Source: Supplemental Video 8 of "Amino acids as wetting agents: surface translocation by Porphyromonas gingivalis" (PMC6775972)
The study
The authors use anaerobic chamber slides and time-lapse microscopy to study how the oral anaerobe Porphyromonas gingivalis, historically regarded as non-motile, behaves when sandwiched between soft agar medium (0.3% agar) and a coverslip, and which genes matter.

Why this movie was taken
To test two deletion mutants made in this work (parent strain 381). sprA encodes an outer membrane component of the type IX secretion system; mfa5 encodes an accessory protein of the minor fimbriae that the authors thought might act as a motility adhesin. Phase contrast, grey scale, no fluorescent marker. Three panels side by side: left and middle ΔsprA, right ΔmfA5 (Δmfa5). No parent-strain panel is included. The legend gives a 15 ms interval, 29 frames/s and about 20 s length. The counter in the right panel matches playback length, so it may not be real time. Incubation age is not given for each panel. Small scale bars are present, but their values are not legible here.

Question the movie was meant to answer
How do cells lacking sprA or mfa5, and the medium around them, look and behave at the agar-coverslip interface?

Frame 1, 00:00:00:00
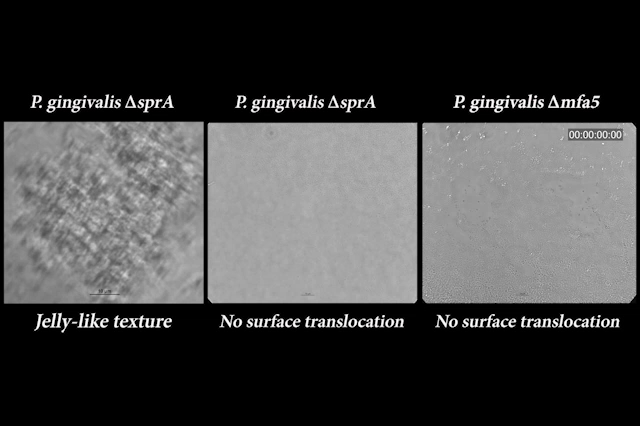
Porphyromonas gingivalis, a short, rod-like anaerobe without flagella, is confined here between soft agar and glass, where any surface travel would have to come from its envelope machinery. Its type IX secretion system carries proteins, including the gingipain proteases, across the outer membrane, and SprA (also called Sov) forms the outer membrane channel. In gliding relatives such as Flavobacterium, this system also delivers surface adhesins that a proton-driven motor moves along the cell. Mfa5 is an accessory protein of the minor fimbriae, and other work indicates that it is itself exported by this pathway, so the two deletions may strike connected steps: export, and one possible adhesin.

At the start, the ΔsprA material on the left is a mottled, streaked mass with no distinct cells, perhaps cells embedded in altered medium or matrix, though poor focus could also blur them. The middle ΔsprA field is almost featureless, with no obvious spreading colony. The Δmfa5 field holds a fine granular layer, probably packed cells, along one side, with sparse dark specks and bright particles or small clumps beyond it. One frame cannot establish immobility; the test is whether cells change position. Without a parent panel, the comparison must come from elsewhere in the study.

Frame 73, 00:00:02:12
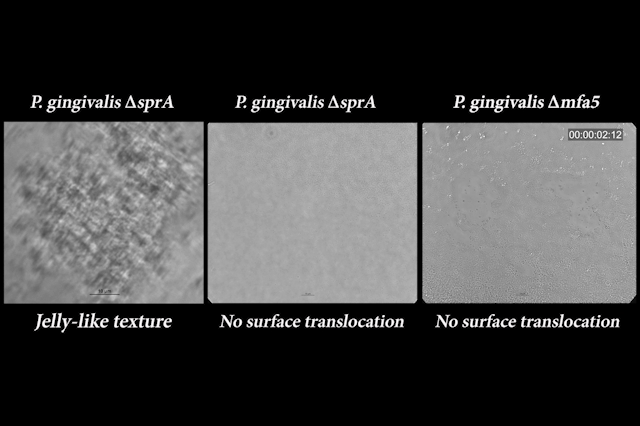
The ΔsprA mass on the left stays cohesive and barely moves over this interval. Its patches make one small outward excursion at about 00:00:01:06, by roughly a twentieth of the scale bar's length near the outer upper border and less lower down, and drift back within a second of playback with all neighbours kept. That is how a gel-like material would respond to a slight disturbance, which fits the authors' "jelly-like" label. One guess is that without type IX export, gingipains stay inside the cells and leave surrounding proteins or matrix undigested; the movie cannot test this.

The Δmfa5 layer, specks and clumps hold their places, and the middle ΔsprA field stays featureless. However, these two panels show no image refresh beyond compression noise, while the left panel takes a new image every nine playback frames. They behave like single held pictures, so they cannot show whether cells move, jiggle or stick.

The left panel has advanced by only about eight images, or 0.1 to 2.4 seconds depending on which timing is right. Flavobacterium gliding, about 1.7 micrometres per second [PMC8986121], might show over the longer time; slow creeping would not.

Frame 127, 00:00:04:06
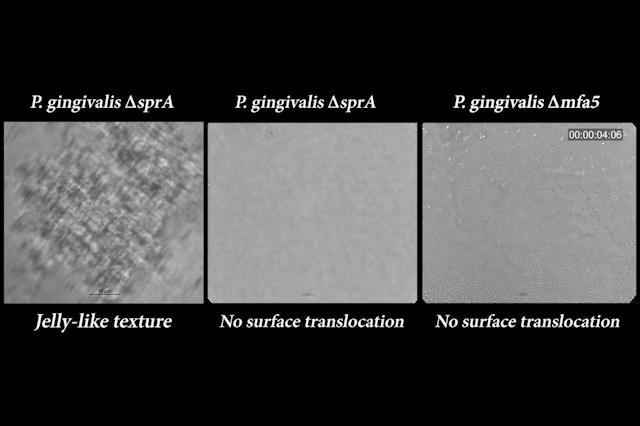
The ΔsprA mass rocks through one clear swing and back while staying in one piece. At about 00:00:02:21 its patches jump toward the lower part: the bright patch near the outer upper border moves by about a tenth of the scale bar's length, the upper dark patch by less, and patches near the lower edge by only about a thirtieth. They hold there with slight easing for about a second of playback, then jump back outward at about 00:00:03:27, ending a little beyond their starting places. The patches keep their neighbours and the border gains no ground, so this is neither flow nor spreading.

A rounded dark spot below the upper dark patch sharpens while the mass is displaced inward and fades when it returns, so it is probably an embedded structure tilting through focus. The uneven, reversible displacement suggests a soft, connected gel pushed from outside, perhaps by vibration or pressure in the chamber; cells gliding independently would change neighbours. With no individual cells resolved, small cell movements within the gel remain untested.

The Δmfa5 and middle ΔsprA pictures are unchanged, and because neither is refreshed, they add nothing about translocation.

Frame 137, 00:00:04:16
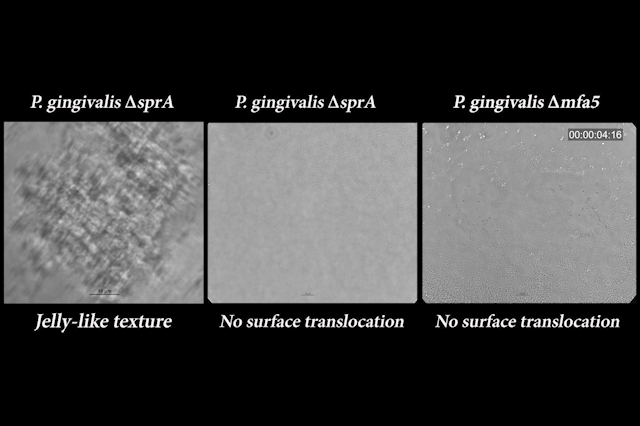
The ΔsprA mass swings toward its lower part a second time, farther than before. The bright patch near the outer upper border moves by nearly a fifth of the scale bar's length, the upper dark patch by about an eighth, and patches near the lower edge by about a twentieth. All move in the same general direction and keep their neighbours, and the rounded dark spot becomes distinct as it did on the last inward swing. Such graded but coordinated displacement suggests a soft gel deforming under slight flow, vibration or pressure in the chamber. It does not look like cells gliding, which should change their positions relative to each other. Stage drift alone would move all parts equally, although it could add to the shift, and focus change probably contributes to the altered mottling.

The Δmfa5 and middle ΔsprA pictures are unchanged. Only about one new image of the left panel has been taken, so this adds little to the case against surface travel.

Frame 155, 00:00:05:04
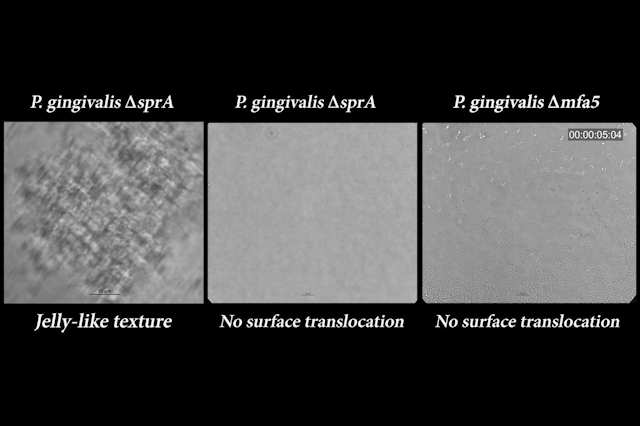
The ΔsprA mass springs back outward and undoes the last swing. Its outer upper part eases first, at about 00:00:04:24, and then the whole mass jumps outward: from their inner position the upper dark patches move about a tenth of the scale bar's length, the bright patch near the outer border farther, and patches near the lower edge about half as far as the upper ones. The parts keep their neighbours and return close to their places before the swing, as a soft, recoiling network would. A viscous material pushed back and forth could do the same, so elasticity is probable and not shown. The unevenness argues against simple stage drift.

The fine grain changes only when the patches jump and stays fixed between jumps, because each recorded image is held; apparent flicker is therefore no evidence of thermal jostling. The rounded dark spot fades as the mass moves outward. The mass's border does not advance, so none of this amounts to spreading.

The Δmfa5 and middle ΔsprA pictures are again unchanged.

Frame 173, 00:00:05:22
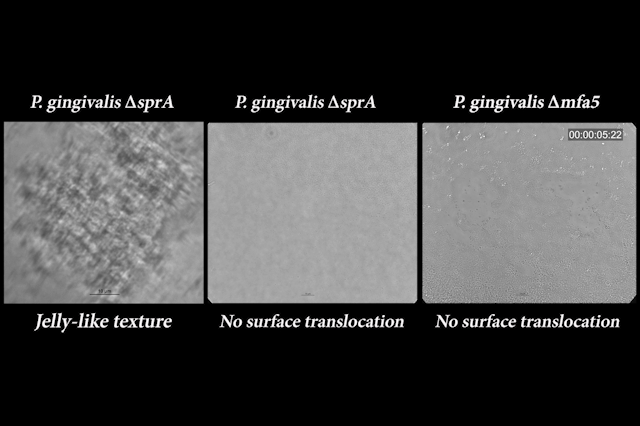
The ΔsprA mass swings inward again without coming apart. In two steps, the bright patch near its outer upper border moves toward the lower part by about a sixth of the scale bar's length, the upper dark patches by about a tenth, and those near the lower edge by about a twenty-fifth, so the material between them must be squeezed or sheared by a small amount. The patches keep their neighbours, as expected if a continuous network links them. The rounded dark spot becomes clear again, as on the earlier inward swings, which favours embedded material tilting through focus over a cell changing position.

The network's composition is unknown. Trapped cells, undigested protein or agar could all contribute. Repeated swings along the same line make slight vibration or fluctuating pressure in the chamber a likelier cause than cellular motors, because no part of the mass advances outward for good.

The Δmfa5 and middle ΔsprA pictures are unchanged, so this brief interval adds nothing about slow translocation.

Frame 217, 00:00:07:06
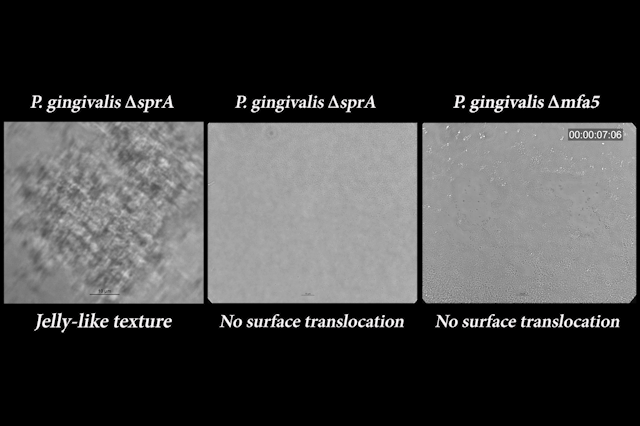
The ΔsprA mass keeps rocking and ends displaced outward, reversing the last swing. It eases part of the way out, moves inward again in two small steps, then shifts outward in two more near the end. Across the interval, the bright patch near the outer upper border moves outward by more than a tenth of the scale bar's length, the upper dark patches by somewhat less, and those near the lower edge by only about a thirtieth. Steady flow through the chamber should have carried everything one way; irregular outside forcing of a soft network, which partly recoils, fits better. The rounded dark spot fades as the mass moves outward, as on earlier swings. Deleting *sprA* should leave the inner-membrane PorL–PorM motor genes intact, but without the export channel any motor activity would probably have no secreted adhesin to move.

The border gains no lasting ground. The Δmfa5 and middle ΔsprA pictures are unchanged and still show no refresh, so their stillness does not lengthen the test for creeping.

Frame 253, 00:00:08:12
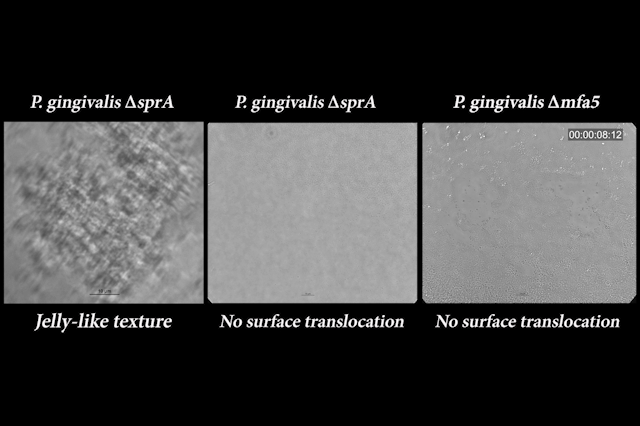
The ΔsprA mass swings inward again in two main steps, at about 00:00:07:15 and at the end of the interval, with a quieter stretch between. Its upper patches move toward the lower part by about a tenth of the scale bar's length while keeping their neighbours. Near its outer upper border, a bright patch moves inward nearly twice as far, and the oblique streaks there sharpen. Patches near the lower edge shift by about a twentieth. This uneven but connected strain suits a soft network pushed repeatedly along one line, probably by vibration or pressure in the chamber; a changing focal plane could explain the streaks and the reappearing round dark spot.

The grain changes together with the patches and stays fixed between the steps, because playback holds each recorded image. The counter is therefore a poor guide to speed: the same swing could have taken hundredths of a second or about a second.

The Δmfa5 and middle ΔsprA pictures are unchanged.

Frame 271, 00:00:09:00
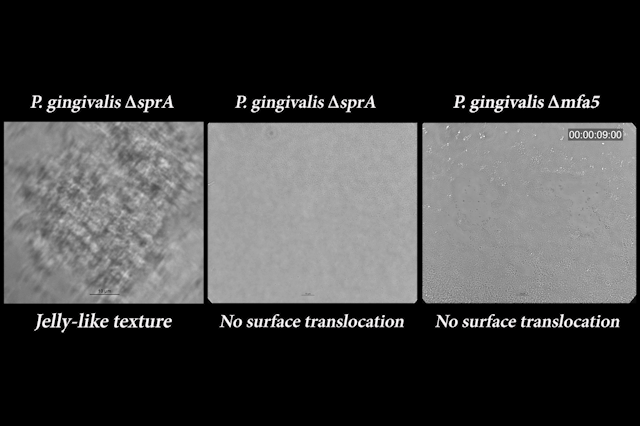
The ΔsprA mass swings outward again in two steps. The bright patch near the outer upper border, which had moved inward, moves outward by nearly a fifth of the scale bar's length and blurs; the upper dark patches move by about a tenth, and the patches near the lower edge by about a twentieth. The patches keep their neighbours throughout, and the mass ends close to its position before the last inward swing. A soft, connected network recoiling would do this, as would changing pressure in the chamber. Stage drift may contribute, but cannot account for the outer part moving more than three times as far as the lower edge. The round dark spot fades and the sharpest oblique streaks soften, so part of the mass has probably left focus. Back-and-forth displacement with no gain in territory argues against cells driving spread.

The Δmfa5 and middle ΔsprA pictures are unchanged and add no evidence about translocation in either mutant.

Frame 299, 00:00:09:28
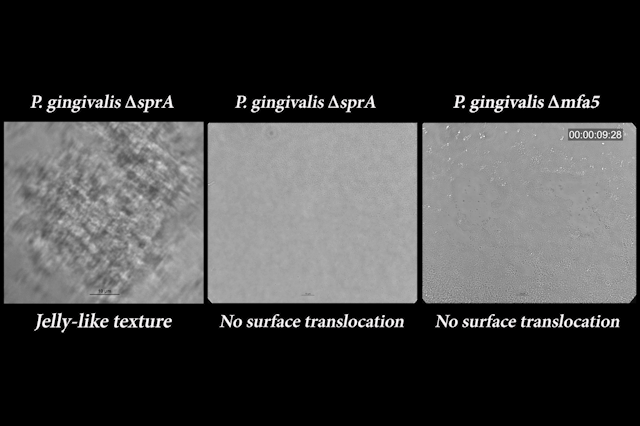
The ΔsprA mass reverses again: its patches shift back toward the lower part, and the bright patch near the outer upper border moves inward farther than its neighbours. The lower patches follow only slightly, so the uneven strain has returned. As before, this direction brings back the rounded dark spot and sharper oblique streaks. The spot reappears in the same place among its neighbours, so it is probably an embedded structure moving in and out of focus rather than a cell arriving.

Displacement and focus changing together suggest a connected gel rocking or quivering under a small, repeated disturbance, such as vibration or pressure in the chamber. That fits a jelly better than one-way sagging, though its stiffness and composition remain unknown. The shifts come in steps with still pauses, again consistent with held images.

No territory is gained. The Δmfa5 layer and specks stay fixed, and the middle ΔsprA field is unchanged.

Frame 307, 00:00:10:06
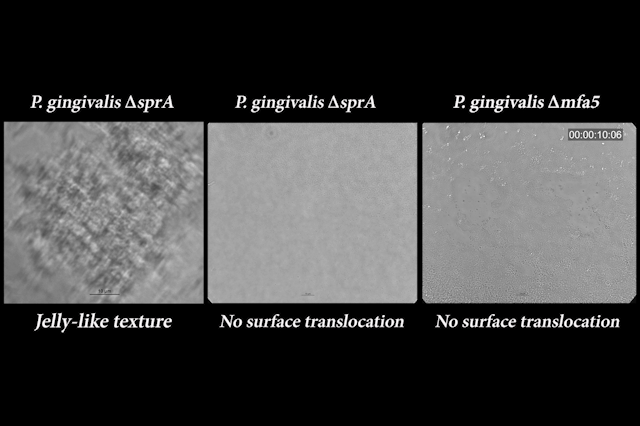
The ΔsprA mass swings back again, and its patches move toward the upper part, by roughly a tenth of the scale bar's length near the top and less lower down. The bright patch near the outer upper border moves outward and blurs, and the rounded dark spot fades, as they did on the previous swing in this direction. That repetition strengthens the picture of a connected material rocking and tilting through focus. A gel that recovers its shape would do this, although a viscous slime pushed back and forth could return to place too, so elasticity remains probable rather than shown. The patches keep their neighbours, so I see no sign of cells migrating through the mass.

The Δmfa5 layer and specks have not moved, and the middle ΔsprA field is unchanged. Their stillness cannot rule out stage vibration in the left panel if the panels are separate recordings, as seems likely.

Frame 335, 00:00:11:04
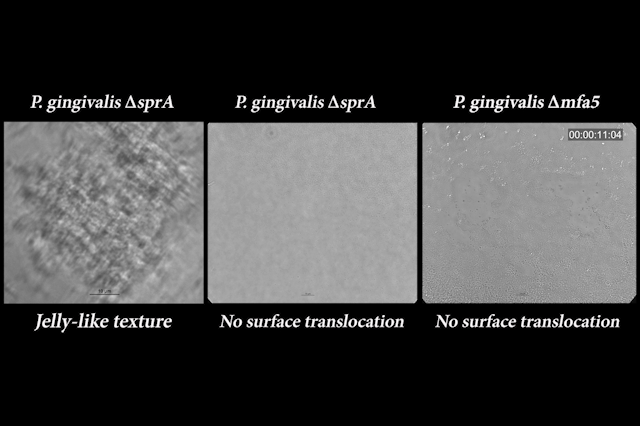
The ΔsprA mass swings toward the lower part again after staying nearly still for the first half of the interval, and it moves in two steps, the second larger. The bright patch near the outer upper border travels inward about one and a half times as far as its neighbours, while patches near the lower edge shift only about a quarter as far as it does. As on the last swing this way, the oblique streaks sharpen and the rounded dark spot reappears among the same neighbours.

The material therefore keeps returning to nearly the same arrangement, with little sign of lasting rearrangement. A connected gel deforming reversibly explains this better than slime that slips and remixes, although small, well-matched back-and-forth forcing could still mislead. The larger movement at the outer upper border suggests that the mass is looser there, or closer to the disturbance, and better held near the lower edge. External vibration or pressure remains likelier than cellular motors, since the border gains no ground.

The Δmfa5 and middle ΔsprA pictures are unchanged.

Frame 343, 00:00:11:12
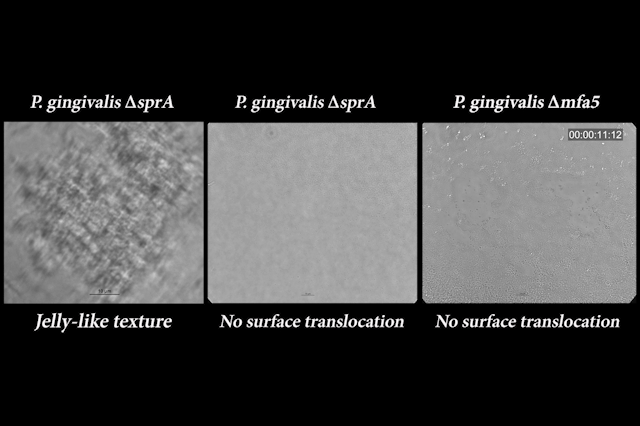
The ΔsprA mass recoils again, and its outer part stretches as it goes. The bright patch near the outer upper border moves outward by roughly a fifth of the scale bar's length and blurs, while the dark patches further in shift less and those lower down barely move. The gap between that patch and the interior therefore widens, reversing the earlier squeeze, without the mass tearing. A weak, connected network would give this way; rigid stage drift alone would not, though tilting through focus could exaggerate the difference.

The rounded dark spot fades once more, as on previous outward swings, which supports an embedded structure leaving focus. A short bright streak sharpens at the inner upper edge, probably for the same reason. The repeated cycle still points to outside forcing, and it says nothing about which molecules bind the jelly together.

The Δmfa5 layer and specks stay put, and the middle ΔsprA field is unchanged, so neither shows translocation.

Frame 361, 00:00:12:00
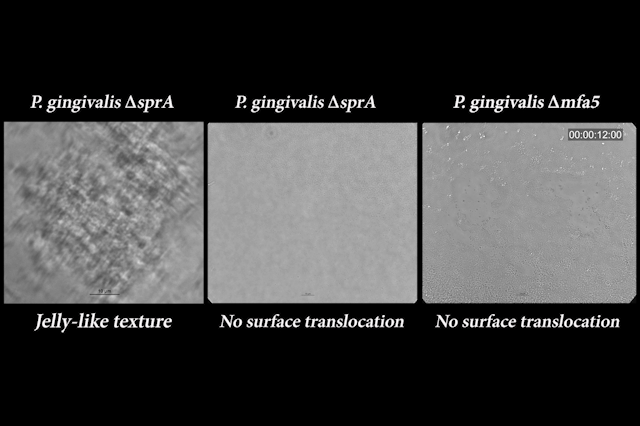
The ΔsprA mass first stretches a little farther outward, at about 00:00:11:21, then compresses inward in its largest single swing so far. At the end of the interval the bright patch at the outer upper border jumps inward by nearly a quarter of the scale bar's length, the upper dark patch by about a seventh, and patches near the lower edge by about a sixteenth. The mass is squeezed by about one percent across its width, which a rigid shift of the stage could not produce, although tilting or focus change could add to it. All parts keep their neighbours, so the connections through the mass probably survive each stretch and squeeze, as in a weak gel.

The rounded dark spot returns just below the upper dark patch, oblique streaks sharpen near the outer border, and the short bright streak at the inner edge fades, so different depths probably come into focus as the mass tilts.

The border gains no lasting ground. The Δmfa5 and middle ΔsprA pictures are unchanged.

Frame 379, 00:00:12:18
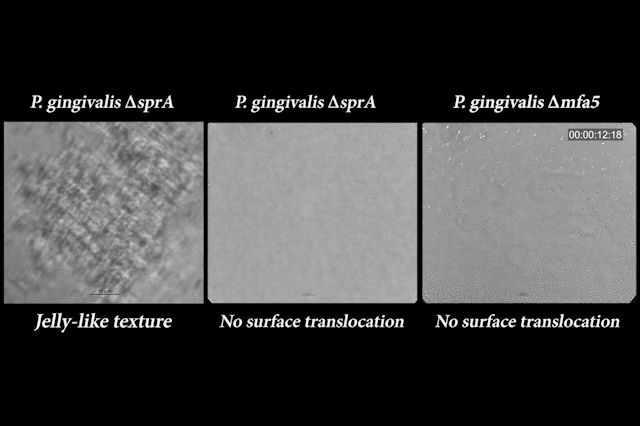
The ΔsprA mass swings outward again, with its loose outer part leading. In the first half of the interval, the bright patch at the outer upper border moves outward while the interior barely shifts. In the second half the interior patches follow by up to about a tenth of the scale bar's length, and those near the lower edge by roughly half that, while the outer patch moves farther still. This order suggests that the pull enters at the outer border and passes inward through a soft, connected network, perhaps delayed by drag from trapped fluid, although so few steps cannot establish a true lag.

The rounded dark spot persists at first and fades only when the interior moves, which fits an embedded structure tilting out of focus. The lower patches move more than on the last outward swing, so an exact replay of that swing looks less likely.

The Δmfa5 layer and specks stay fixed, and the middle ΔsprA field remains unchanged, so neither shows translocation.

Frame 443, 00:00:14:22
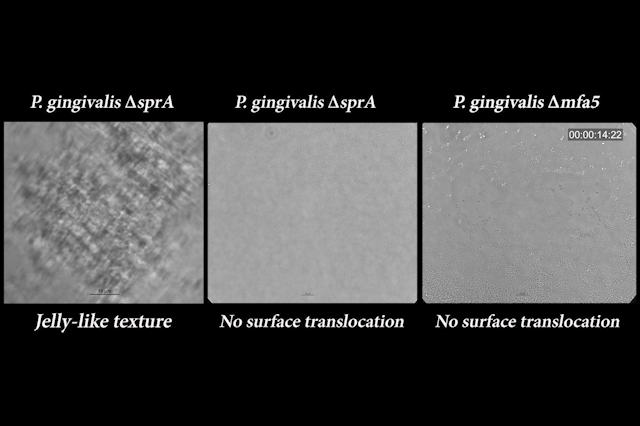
The ΔsprA mass keeps rocking at roughly half its recent amplitude. It stays outward at first, then moves inward at about 00:00:13:15, outward again by about 00:00:14:03, and inward once more at about 00:00:14:12. At each swing the bright patch near the outer upper border travels about a tenth of the scale bar's length, the upper dark patches somewhat less, and those near the lower edge only about a thirtieth. It ends displaced inward from where the interval began, by less than a tenth of the bar at the outer patch. Weaker movement could mean that the disturbance is fading and the soft network is damping it, but so few images cannot tell this from an irregular, continuing push. The patches keep their neighbours and gain no lasting ground, so neither cell migration nor flow is needed to explain the movement.

The Δmfa5 and middle ΔsprA pictures are unchanged. Because they show no refresh, elapsed playback does not argue against gliding in the Δmfa5 cells at any speed, and slow creeping over minutes or hours is likewise untested.

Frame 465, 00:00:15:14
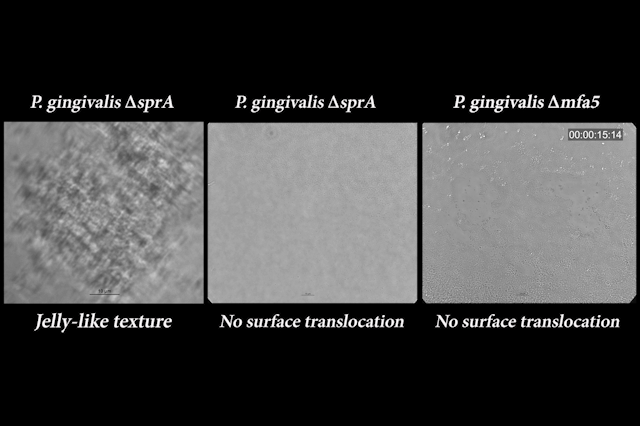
The ΔsprA mass drifts very slightly back outward and then almost stops, so its rocking stays weak for a second interval. The bright patch near the outer upper border moves by only about a twentieth of the scale bar's length. The interior dark patches move a little less, and those near the lower edge barely move. All keep their neighbours. The gradient is the same as in the larger swings, so the outer part still seems to be the looser part of a connected network. The smaller amplitude fits a disturbance dying away, although the forcing could simply be irregular.

The long oblique streak near the outer border softens while a faint parallel one appears beyond the mass's inner lower margin. This probably reflects slight tilting through focus, since no cell or fragment can be followed into that place.

The Δmfa5 layer and specks hold their places, and the middle ΔsprA field is unchanged, so there is still no translocation.

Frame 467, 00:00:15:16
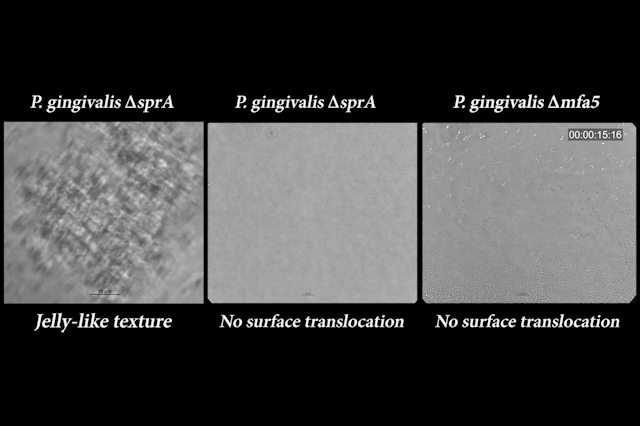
The ΔsprA recording starts over here, so the abrupt change is no event in the mass. At this image its patches, streaks and grain match the very first view of the movie in every detail. The dark patches that become more distinct and the streaks that lengthen are those of the opening, and the mass neither moved in depth nor rearranged. About 52 separate images of the left panel were therefore recorded: some 0.8 seconds if they were 15 ms apart, or about 15.5 seconds if playback is real time.

The last image before the restart and the first one show the patches in almost the same places, within a few hundredths of the scale bar's length. After all its swings the mass had therefore come back close to its starting position, but its contrast and fine texture differ more than its position. Small changes in depth or slow internal rearrangement could explain that difference.

The Δmfa5 and middle ΔsprA pictures are unchanged.

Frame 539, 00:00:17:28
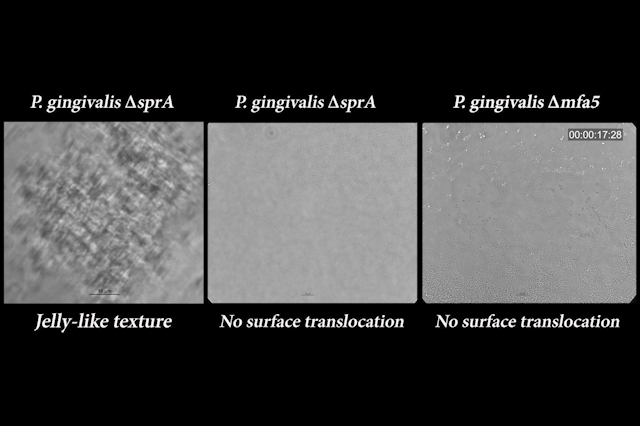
The ΔsprA mass repeats its opening, so its quiet here is the quiet already seen at the start and not a new settling. It holds nearly still, makes the same slight outward excursion, at about 00:00:16:22, of roughly a twentieth of the scale bar's length near the outer upper border, and drifts back with its neighbours unchanged. This replay is not independent evidence that the disturbance died away or that the network recovers its shape.

The Δmfa5 layer and specks stay fixed, but their picture is still not refreshed. Losing Mfa5 should leave the FimA fimbriae and type IX export in place, so these cells could still grip the surface; even real stillness would not mean that they cannot adhere. The two mutants overlap in one respect: blocking type IX export keeps Mfa5 from reaching the outer membrane [PMC7835359], so ΔsprA cells should also lack it at the surface, together with exported gingipains. The middle ΔsprA field shows no spreading.

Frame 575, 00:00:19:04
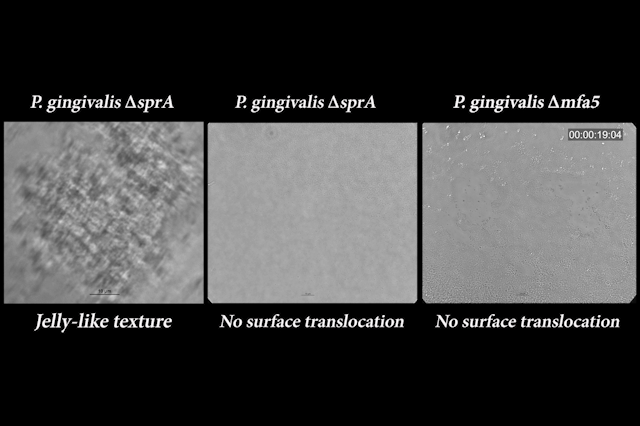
The ΔsprA mass replays its first inward swing, so it is moving and not still. At about 00:00:18:07 the bright patch near the outer upper border jumps toward the lower part by about a tenth of the scale bar's length, the upper dark patch by somewhat less, and the patches near the lower edge by about a thirtieth; by the end it has eased a little way back. The rounded dark spot sharpens below the upper dark patch as the mass moves inward, then softens with the easing. It follows the displacement as on the other swings, so tilting with the rocking explains it better than a separate vertical movement. Its fixed place among its neighbours again argues for an embedded structure over a migrating cell.

The Δmfa5 and middle ΔsprA pictures end as they began. Neither mutant has visibly translocated, but with one panel replayed and two not refreshed, and without a parent panel or longer recording, the movie cannot show that losing either protein causes this.

